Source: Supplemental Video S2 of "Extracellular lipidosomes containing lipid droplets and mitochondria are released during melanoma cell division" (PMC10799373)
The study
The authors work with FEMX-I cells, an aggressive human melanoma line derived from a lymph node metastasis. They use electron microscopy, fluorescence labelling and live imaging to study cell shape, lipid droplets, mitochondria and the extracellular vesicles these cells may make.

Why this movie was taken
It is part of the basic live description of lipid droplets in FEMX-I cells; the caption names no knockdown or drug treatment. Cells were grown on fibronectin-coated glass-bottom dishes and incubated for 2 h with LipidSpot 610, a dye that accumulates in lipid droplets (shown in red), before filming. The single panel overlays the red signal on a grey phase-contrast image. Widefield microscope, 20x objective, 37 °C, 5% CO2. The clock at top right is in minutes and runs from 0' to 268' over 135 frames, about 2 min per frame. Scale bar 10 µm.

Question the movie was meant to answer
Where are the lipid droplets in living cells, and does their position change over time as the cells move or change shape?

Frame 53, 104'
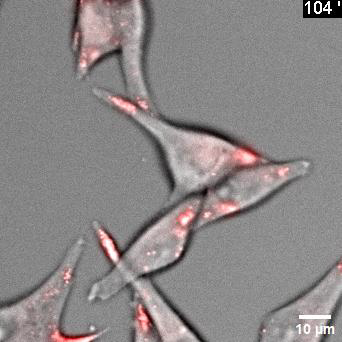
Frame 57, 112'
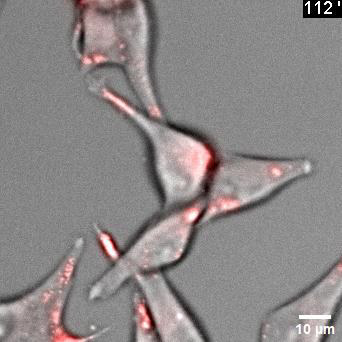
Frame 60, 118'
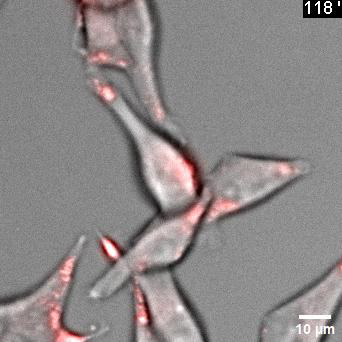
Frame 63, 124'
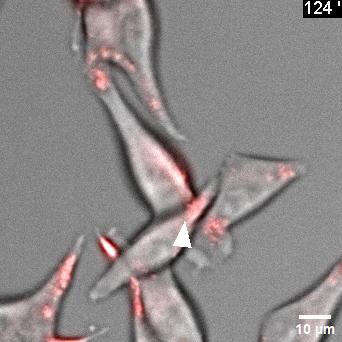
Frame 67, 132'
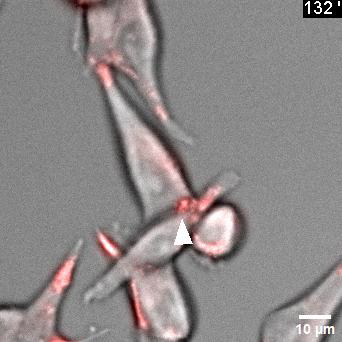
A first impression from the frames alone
A corner stays almost droplet-free for about 30-40 min, then is loaded within about 10 min as it narrows. Seen: the corner that spreads at about 100-104' appears in every later sheet frame up to 154'. It slides along the oval cell and stays nearly empty. Lipid reaches it only at 144-154', when it has thinned into a process. This changes the earlier reading that the empty corner retracted and a different corner was loaded. The sister daughter, by contrast, loads a new narrow process within minutes. Inference: having a protrusion is not enough, and loading may need a later step such as narrowing, microtubule entry, ER or mitochondrial invasion, or adhesion maturation. The central spindle's detachment at 126-128' also comes shortly before loading and could have changed tension.

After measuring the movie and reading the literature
A new cell corner fills with fat late
In one melanoma cell a new corner stays empty of fat droplets for about 45 minutes and then fills within about 8 minutes, when a clump of droplets leaves another corner and travels along the cell edge, a transfer the authors themselves marked with arrowheads.

What cannot be tested comes first: nothing here shows the cause. There is no cytoskeletal label or perturbation, corner width could only be judged by eye, and Fig. S3, which shows this cell, could not be opened.

The observation holds for one corner of one cell. FEMX-I melanoma cells keep lipid droplets in dense clusters at their corners. A triangular cell puts out a new corner at about 98-100 min against an oval cell. It is one continuous corner: it slides along, stays blunt until about 134 min and is then drawn into a thin process. Red signal inside its tip is 0-4 until 144 min and 41 by 154; the same disc on the cell's loaded arm reads 54-86. So it is empty for about 46 min and fills in about 8.

The lipid comes from the right-hand corner. Its front creeps along the lower edge from 126 to 140 min at 0.44 um/min. A cluster then separates and runs on at about 1.9 um/min. Arrowheads in the movie follow this cluster. Movement began before the corner thinned.

Does a corner need to narrow first? In Video S1 one corner repeats the delay, empty from 274 to 330 min and filled as a loaded neighbour collapses. One broad corner fills within 12 min as the cluster beside it splits. One small pointed spur stays at background for 160 min. Narrowness is thus neither required nor enough, on one example each.

In 3 of 3 cluster loadings (main 1, S1 2) the droplets came from a cluster that was being split or displaced, so I favour waiting for a donor. Against it: in the main movie the donor corner had already retracted by 104-118 min, yet nothing reached the new corner until 146, and the donor was not used up. In S7 one new arm, and in S3 one new process, received a few droplets within about 10-30 min with no such donor change. The claim therefore covers dense loading only, at about 50%. In both delayed cases the corner also became thinner, so a maturation step, as when microtubules and ER enter axon branches, remains a real rival. The neighbour's rounding at 126-128 min is one coincidence.

The source paper reports the central event, translocation from one daughter extremity to the other, citing this video and leaving the mechanism open. What is left is small: the delay, a speed, a second delayed case and counterexamples to a width rule. Searches found no other report of it.

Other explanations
1) Narrowing or maturation licenses loading (first reader; includes microtubule or ER entry). For: thinning precedes arrival in the main movie; the S1 delayed corner fills as the cell becomes spindle-shaped (2 of 2 delayed cases); the narrow S3 process receives puncta within about 10 min. Against narrowing as a rule: 1 broad S1 corner loads while wide; 1 small pointed S1 spur stays at background (7-10) from 658 to 818 min, though a spur may not be a real corner. Invisible maturation cannot be excluded. About 0.25. 2) Passive flow: cell elongation and sliding sweep droplets along. For: slow speeds; collapse-linked loading in S1. Against: the cluster separates from and outruns its reservoir. About 0.15. 3) Tension change when the neighbouring cell rounds up at 126-128 min. For: timing, n=1; the front moves fastest after it. Against: the reservoir was on this edge by 118-124 min. About 0.05. 4) Artefact (focus, overlap, another cell's lipid). Against: control reads high, signal stable, lipid persists. About 0.05.

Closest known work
PMC10799373 (source, opened in passages): nearest; the same event in the same cell, reported as translocation. Left as new: the length of the empty time, the transfer speed, one further delayed case and the width counterexamples. PMC4895713 (opened, passages): in a fungus, peroxisomes and lipid droplets drift slowly to the growing end by F-actin and myosin-5, opposed by microtubule transport; differs in organism and in no corner-to-corner batch. PMC8916118 (opened, passages): microtubules and ER enter preformed axon branches, with mitochondria accumulating; analogy for a later licensing step, no lipid droplets. PMC9368945 (opened, search words gave no match; abstract only): ARP2/3 and MYH9 affect droplet motility in HeLa. PMC13187734 (not opened, abstract): kinesin-1 on hepatocyte droplets. No search listing showed delayed batch loading outside the source.

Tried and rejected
Corner replaced by a new one: rejected by every-frame tracing. Local dye uptake or focus: rejected by a moving cluster, stable total red and a high control. Narrowness as a necessary or sufficient rule: one S1 counterexample each. My own wider claim, that all filling depends on a donor rearranging: rejected for sparse loading by S3 and S7. The front table and control that crashed in a check were rerun in a check. Automatic corner width was not done (overlapping cells). S6 was not counted either way: its corner was present at the start and later overlaps a lipid-rich neighbour.

